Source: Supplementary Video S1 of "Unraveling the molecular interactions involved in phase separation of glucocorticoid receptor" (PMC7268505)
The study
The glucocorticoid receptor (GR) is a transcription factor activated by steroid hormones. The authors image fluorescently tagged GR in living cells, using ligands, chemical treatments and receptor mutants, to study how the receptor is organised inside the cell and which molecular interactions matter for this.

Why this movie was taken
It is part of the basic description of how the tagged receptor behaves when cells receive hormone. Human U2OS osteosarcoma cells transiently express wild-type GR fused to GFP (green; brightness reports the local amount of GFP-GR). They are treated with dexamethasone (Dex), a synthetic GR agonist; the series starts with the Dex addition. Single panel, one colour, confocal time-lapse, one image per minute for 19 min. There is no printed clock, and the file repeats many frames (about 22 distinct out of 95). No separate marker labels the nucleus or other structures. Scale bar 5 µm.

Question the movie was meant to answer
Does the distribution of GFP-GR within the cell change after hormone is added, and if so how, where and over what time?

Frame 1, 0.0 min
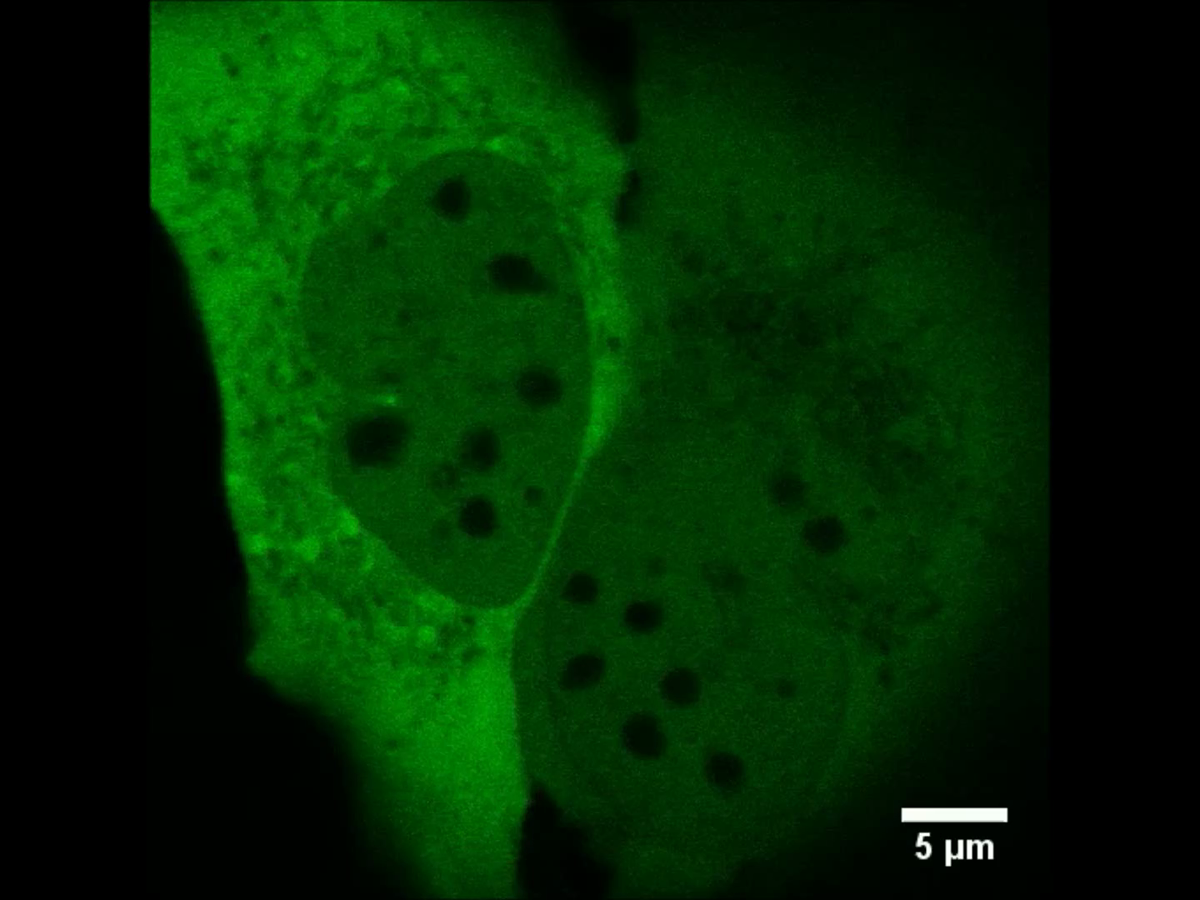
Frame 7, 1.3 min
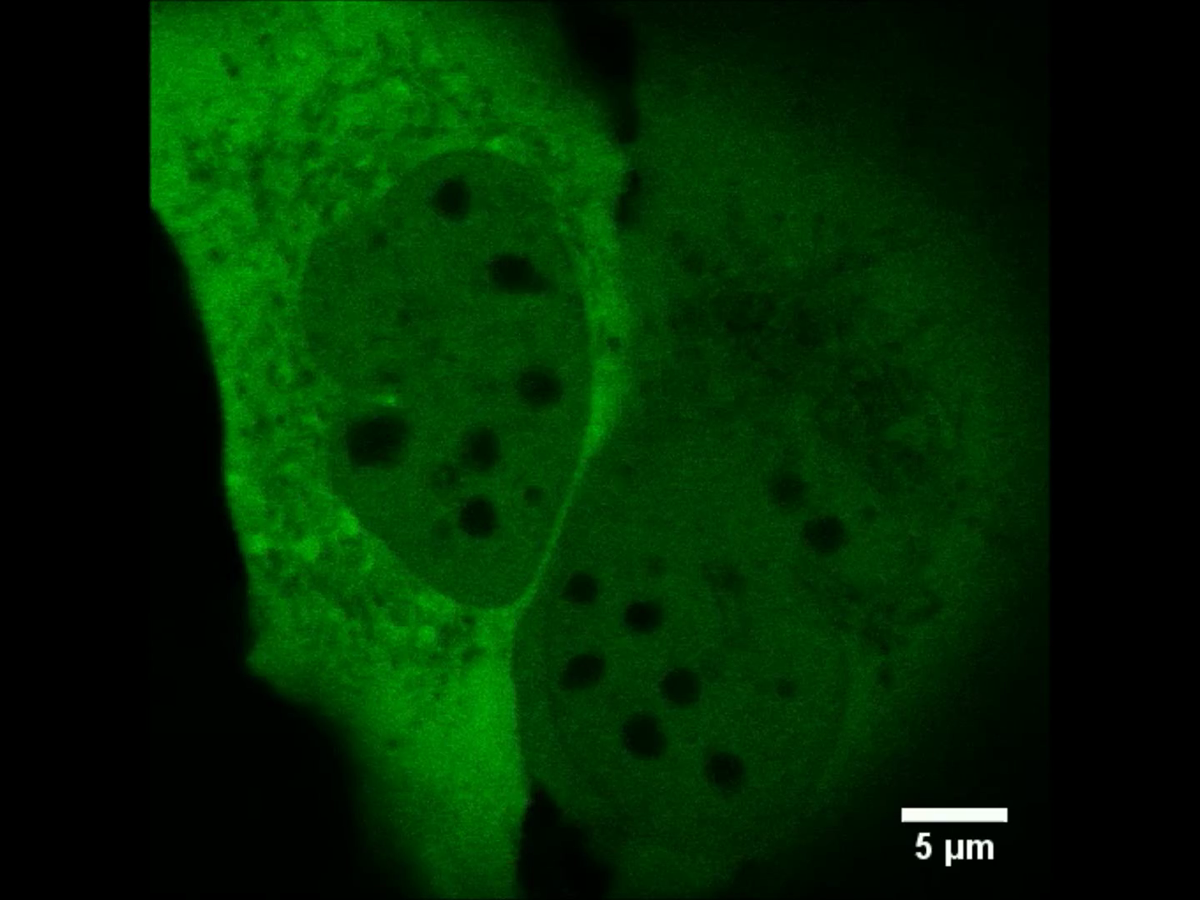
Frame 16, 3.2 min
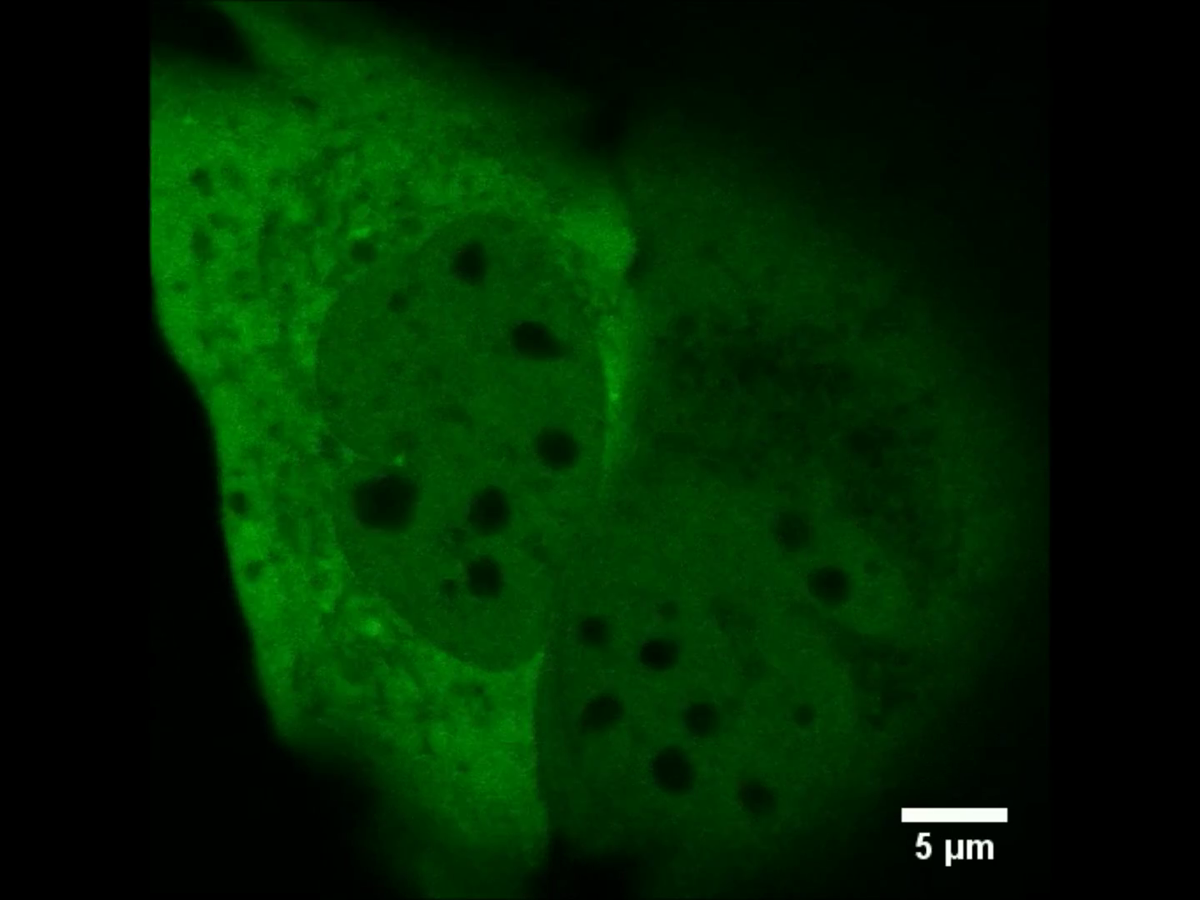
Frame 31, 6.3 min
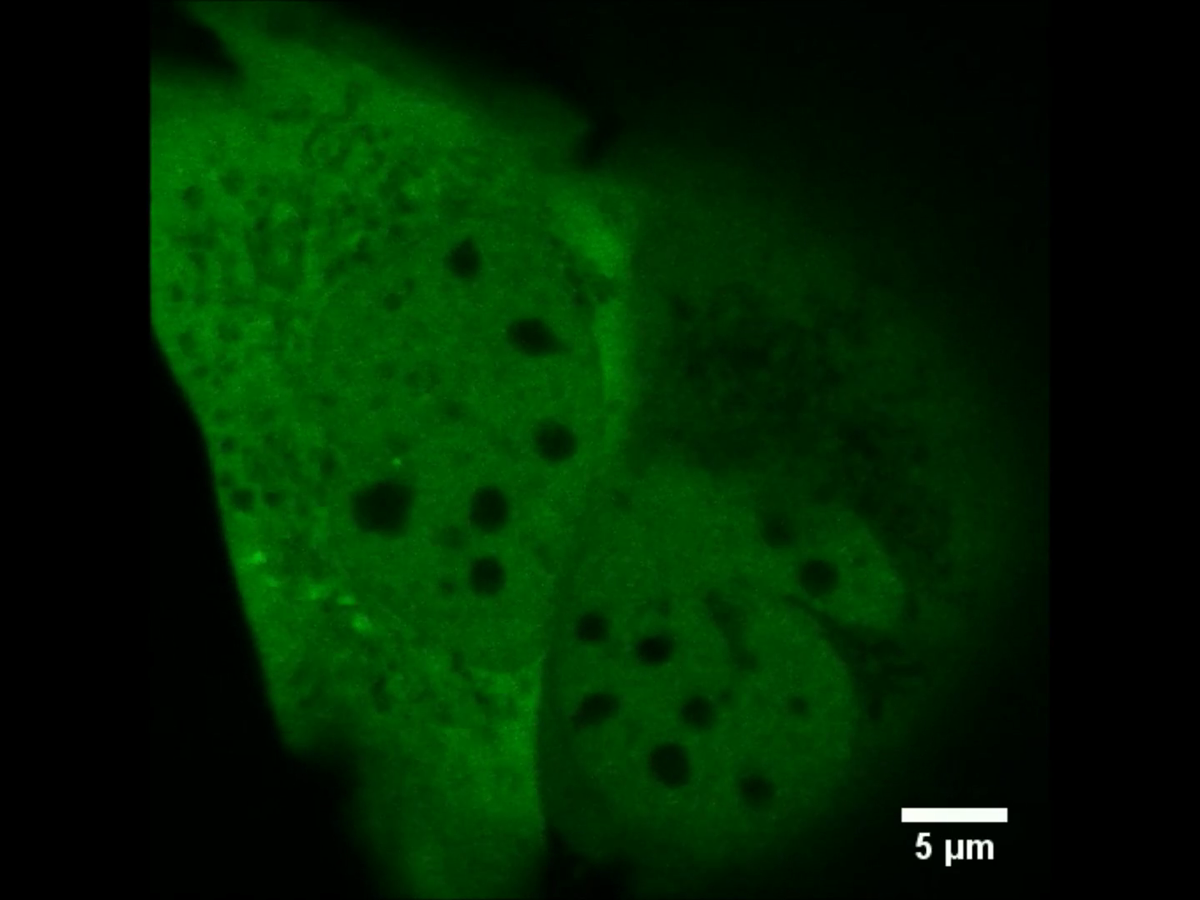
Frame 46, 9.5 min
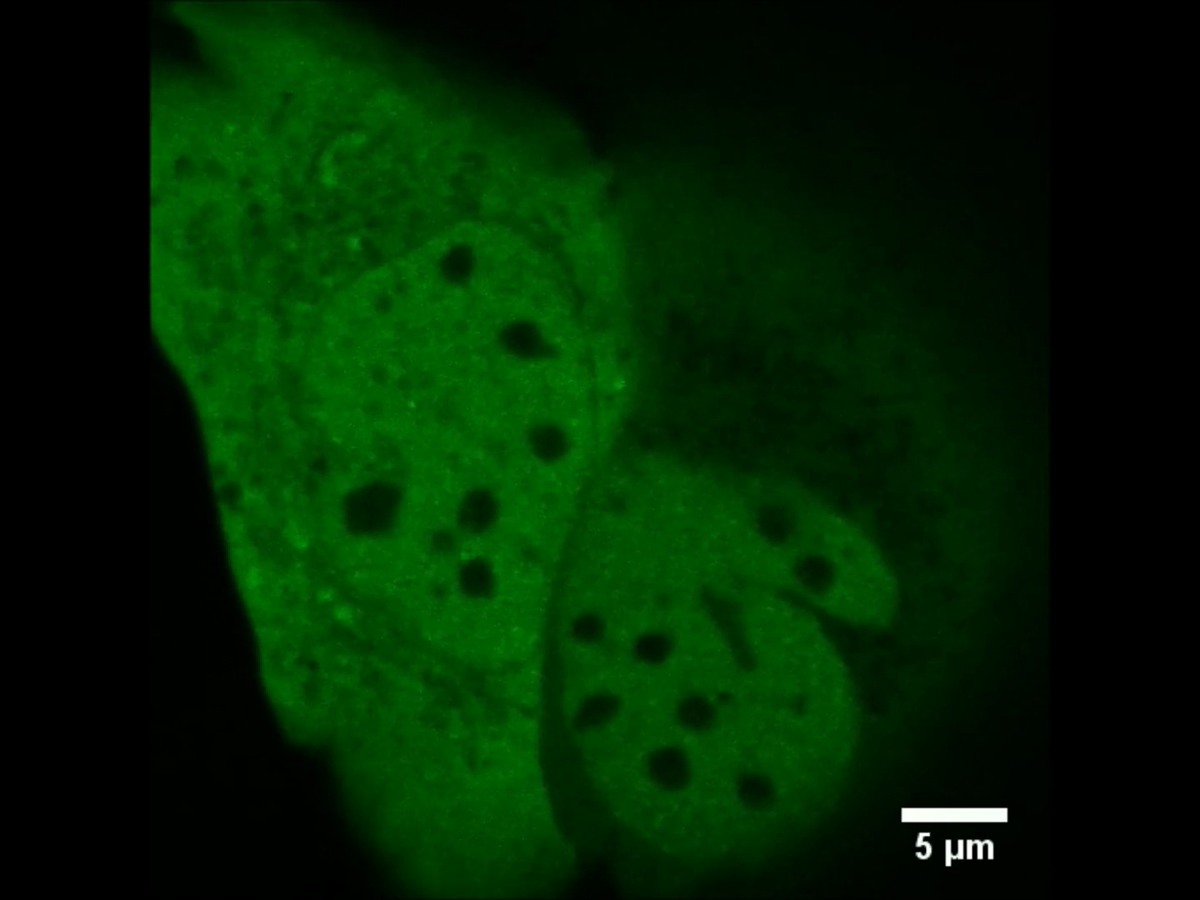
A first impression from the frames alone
A compact GFP-GR spot at the fold tip stays brighter than both compartments while they match. Seen: the streak at 0 min becomes a compact spot by 3.2 min, with a thin strand leading to it from the nuclear edge. The spot holds its place relative to the nucleolus in several distinct exposures (3.2, 4.2, 5.3, 6.3, 7.0, 7.6 min) and is no longer evident by 8.7 min. At 5.3 to 7.6 min nucleoplasm and cytoplasm nearly match, so a fold holding ordinary cytoplasm should be almost invisible, yet the spot still exceeds both. This qualifies the summary's view that the streak simply fades with the cytoplasm. Inference: receptor may be locally enriched at the tip of an envelope infolding (pore-rich membrane, a transport or chaperone-bound intermediate, a trapped vesicle), or the spot may be a fluorescent deposit or nuclear body unrelated to GR. Its loss as the nucleus overtakes the cytoplasm would suit a transit-related pool, but a focal shift could also remove it.

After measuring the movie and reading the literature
Bright speck sits in a nuclear fold briefly
As hormone drives a fluorescent receptor into the nucleus, one tiny bright speck (one fold in one cell) stays at the inner end of a fold in the nuclear surface for several minutes, then vanishes between two images; it most resembles the bright specks of the surrounding cytoplasm, but what it is was not tested.

What causes this spot is untested: there is one colour, one plane, no marker and no GFP-only or untransfected control. The count is one spot, in one of two folded nuclei, in one movie; the other two movies show no fold or cytoplasm.

When dexamethasone is added, GFP-GR moves from cytoplasm to nucleus over about 19 minutes. The brighter cell's nucleus has a narrow fold ending just above its largest nucleolus. It looks bright while cytoplasm is brighter and dark once the nucleus is brighter, as a cytoplasm-filled infolding should.

The reader's spot is real. It is compact in five exposures, preceded by a streak in the first, and keeps its place beside the nucleolus to about 0.2 um. At frames 28-38 nucleoplasm (81-89) and cytoplasm (86-88) nearly match, yet the spot reads 107-114. Average cytoplasm in the fold does not explain that. It is not, however, brighter than the brightest cytoplasm: puncta reach 131-164 and 2-21% of cytoplasmic pixels are as bright. This meets the reader's own refutation test for special enrichment.

From frame 18 to 38 its absolute brightness is steady while cytoplasm falls and nucleus rises; its contrast does decline, from 27.9 to 21.3. It is then lost in one interval, while import continues. Size and contrast fall in the range of cytoplasmic puncta. No large enrichment shows at the nuclear rim, and none in the second cell's folds, though both tests are weak.

The best reading, about 60% likely, is a vesicle-like cytoplasmic punctum in the fold tip. Against it, a bright punctum within 0.7 um of a given point is expected in only 1-5% of exposures, and this one stays locked to the nucleus while many others were lost by the tracker. A pocket of patchy cytoplasm is the main rival. The loss coincides with the nucleus overtaking the cytoplasm, which the transit idea would also predict; a local z movement would do as well. No whole-field refocus is seen.

Late endosomes at the tips of nuclear invaginations near nucleoli are already documented, including in live cells. What is left is a single unidentified punctum of that kind in a GFP-GR cell. The source paper passages and figures inspected do not mention it, and no paper on GR at a fold tip was found. Rab7/LAMP1 labels, an untransfected control and z-stacks would decide it.

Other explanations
1. Pocket or steep part of the fold holding ordinary patchy cytoplasm, about 18%. For: explains the streak; 2-21% of cytoplasmic pixels are this bright. Against: compact spot keeps its brightness as cytoplasm falls.
2. Receptor enriched at fold membrane or as a transit intermediate, about 7%. For: timing of loss; tip location. Against: rim profiles at frames 23-43 pass smoothly from cytoplasm to nucleus, but the mask comes from frame 93 and this test had no positive control for a thin rim, so it only excludes large enrichment; not in the second cell's folds (1 nucleus, weak); import goes on after the loss.
3. GR focus or other nuclear body, about 8%. For: mean GR focus is 1.34x nucleus, the spot 1.21-1.48x; bright perinucleolar foci exist after Dex. Against: lies on the fold axis; a precursor is present in the first exposure; it goes as foci form.
4. Artefact, about 1%: separate exposures, nucleus-locked, field mean 48-49. Other or unknown, about 6%.
Cause of loss: no global refocus at frames 38-43 (nucleolus area 2216 to 2341 px, fine texture unchanged); a local sub-micron z shift remains possible.

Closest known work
Nearest: PMC5362417 (opened): Rab7+ late endosomes inside nuclear envelope invaginations, often close to nucleoli, also in live time-lapse, with CD9-GFP cargo at the tip. Same: a punctum at an invagination tip beside a nucleolus. Differs: endosome markers and extracellular-vesicle cargo, other cells, no GR or hormone. What is left as new: only that a punctum in a GFP-GR cell is seen there during Dex response, identity unknown.
PMC7563309 (opened): review; type II invaginations have pores, often touch nucleoli, and late endosomes dock in them.
PMC9243388 (opened): review; cytoplasmic core and pores of the nucleoplasmic reticulum.
PMC6929123 (abstract only): steroid hormones induce nucleoplasmic reticulum in endometrial cells; fold formation, not receptor location.
PMC3146484 (opened, no passage matched): live GR import.
No paper found on GR enriched at an invagination tip; searches cover titles and abstracts only.

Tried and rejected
Repeated-frame artefact: rejected. Global gain or focus jump at the loss: not seen. Spot outshines all cytoplasm: rejected. Large enrichment along the nuclear rim: not seen, with an approximate mask and no positive control for a thin rim; the same profile does find the compartment step at frame 93. Same feature in the second cell's folds: not found. The maximum search in a check jumped to other structures after frame 38, so the registered tip values of checks are used. Punctum lifetimes of a check are unreliable because tracks merge and break.

